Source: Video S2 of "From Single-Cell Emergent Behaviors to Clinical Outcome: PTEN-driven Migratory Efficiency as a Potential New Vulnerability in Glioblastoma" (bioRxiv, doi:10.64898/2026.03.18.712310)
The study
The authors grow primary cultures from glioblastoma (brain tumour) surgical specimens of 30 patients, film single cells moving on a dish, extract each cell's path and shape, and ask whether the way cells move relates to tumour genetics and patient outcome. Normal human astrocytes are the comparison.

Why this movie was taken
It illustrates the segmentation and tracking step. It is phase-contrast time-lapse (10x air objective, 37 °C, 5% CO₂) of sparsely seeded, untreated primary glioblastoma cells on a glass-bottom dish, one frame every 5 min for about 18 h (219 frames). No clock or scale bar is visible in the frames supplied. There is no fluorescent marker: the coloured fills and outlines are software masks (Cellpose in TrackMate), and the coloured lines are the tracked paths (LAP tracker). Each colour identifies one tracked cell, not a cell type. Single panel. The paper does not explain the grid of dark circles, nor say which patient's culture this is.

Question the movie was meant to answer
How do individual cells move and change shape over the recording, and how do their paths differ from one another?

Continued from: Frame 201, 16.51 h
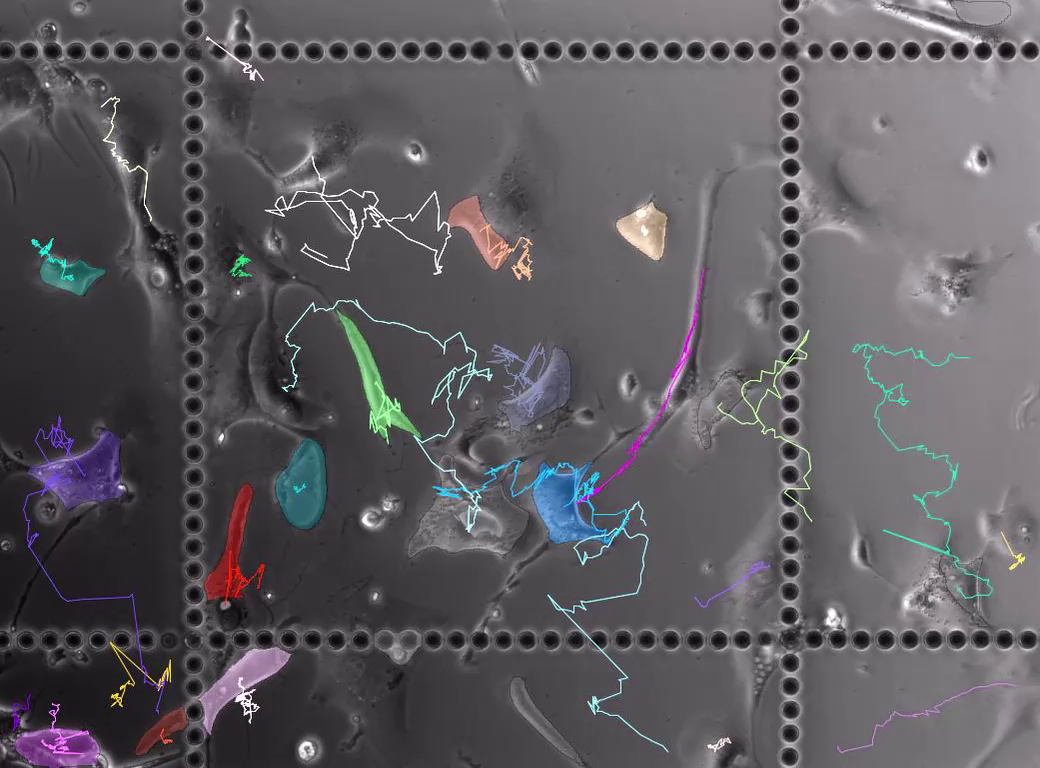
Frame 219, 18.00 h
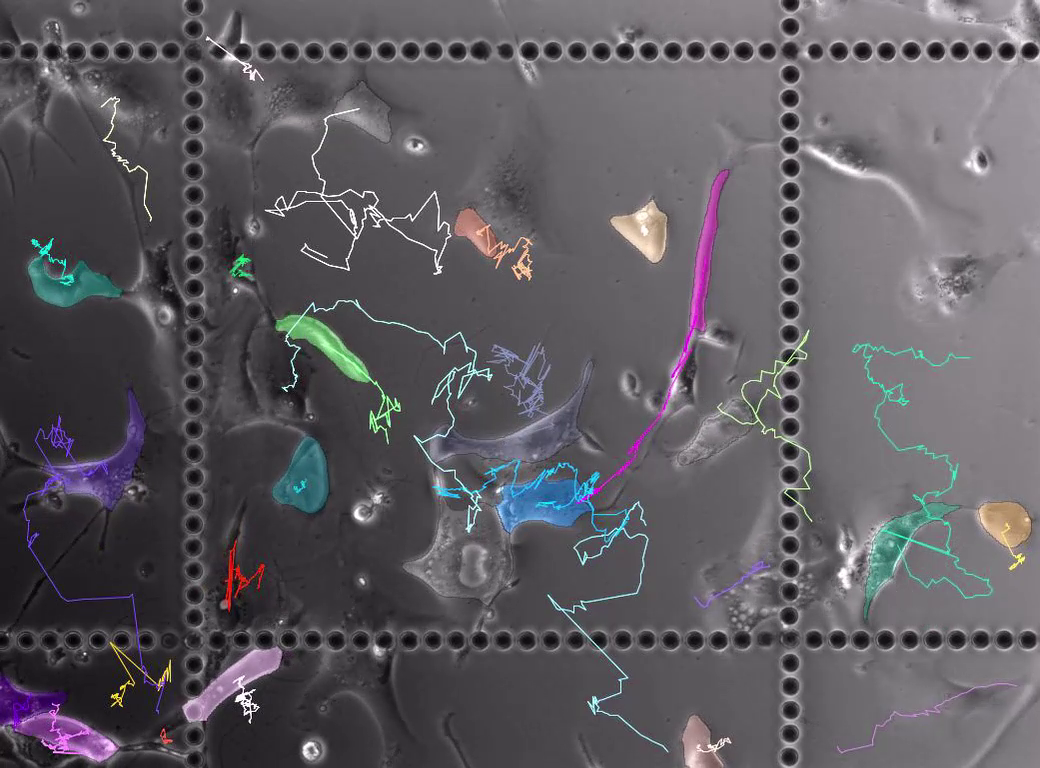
The central cells end the recording by rebuilding fronts, while retraction removes an old link. The forked process lets go of the neighbour between 16.5 and 16.8 h, then shortens and recoils along the arched fibre toward the flat cell. Its thick, twisted strands show no nucleus, so it is more likely a retracting process than a migrating cell.

The neighbour's broad sheet draws into concave, ruffled arms, then spreads again by 18.00 h around its ring-shaped inclusion. The three-armed cell is already stretched into a broad crescent by about 17 h, although the mask recovers this shape only later; it shifts toward the neighbour and ends joined to it by a bright strand. The branched cell broadens sideways.

The far-right cell re-forms a crescent, then narrows into a spindle and turns inward. The granular cell advances away from the group as a broad crescent, its long tail reabsorbed by about 17.1 h while a fine thread remains; its final mask omits part of it.

The spindle keeps moving along its axis as its front extends and its rear follows, with little change of form. Its slow glide contrasts with the three-armed cell's heavy remodelling, so shape change predicts travel poorly here.

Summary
Glioblastoma cells probably move by coupling actin-driven protrusion to adhesion and rear contraction; this unlabelled movie shows only the resulting shapes and paths. Broad fronts advanced and tails thinned, but most fronts were temporary. The far-right cell moved toward the centre until about 3 h, stalled as a star by 4.5 h, turned downward with repeated repolarisation and headed inward in the last hour. The former teardrop looped, then left as a crescent after 5 h. The granular cell touched its neighbour by about 5.3 h, lost broad contact by 8.7 h but kept a thread to the group until about 10.5 h, reversed toward the group by 12.5 h and left again after 14.5 h. The neighbour travelled a long curved route. The three-armed cell remodelled with little travel until late.

The spindle glided along its axis and ended about one body length away, still slender. Its front advanced fairly steadily from 4 to 14 h while its rear paused and caught up in steps. I identified no division.

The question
The movie answers this partly. At least four behaviours are visible: persistent gliding (spindle); front-led travel with turns (far-right cell, neighbour, former teardrop); back-and-forth wandering (granular and branched cells); and near-arrest, either with stable shape (kite-shaped cell) or vigorous remodelling (three-armed cell). The 0, 5.28, 10.07 and 18.00 h frames show these contrasts best. Shape change therefore predicts travel poorly here: the steady spindle outdistanced the restless three-armed cell. Mask loss, omitted thin sheets and processes and broken tracks create false rounding, retraction and steps, so speeds and shape statistics need checking. The forked object tracked late is probably a retracting process, not a cell, whereas a large flat cell beside it is scarcely outlined. One culture without astrocytes or outcome data cannot address genetics or prognosis.

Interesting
First, the spindle travels without an obvious broad front. A nearly steady front with a stepwise rear suggests that periodic rear release limits its glide. I am confident of the movement, not the mechanism. Imaging actin and adhesions, with myosin II or Arp2/3 inhibition, would test it.

Second, contact between the granular cell and its neighbour was followed by retraction, a long tether and separation, yet the granular cell later returned. This could be contact repulsion with short memory, or chance repolarisation. In neural crest cells, collision disassembles matrix adhesions at the contact through N-cadherin [PMC5988567]; whether that happens here is unknown. Confidence is moderate for the sequence and low for the cause. Comparing many collisions with matched free cells, and blocking N-cadherin or Eph signalling, would help.

Third, the neighbour carries one large, bright, ring- or crescent-shaped inclusion from the first frame to the last, through every change of shape. It is not a gap that opens and closes. It could be a vacuole or an engulfed body. Glioblastoma cells can form large vacuoles from macropinosomes, though that was shown under drug treatment [PMC3118192], so identity here is uncertain. Nuclear and membrane dyes with fluorescent dextran uptake would distinguish these.

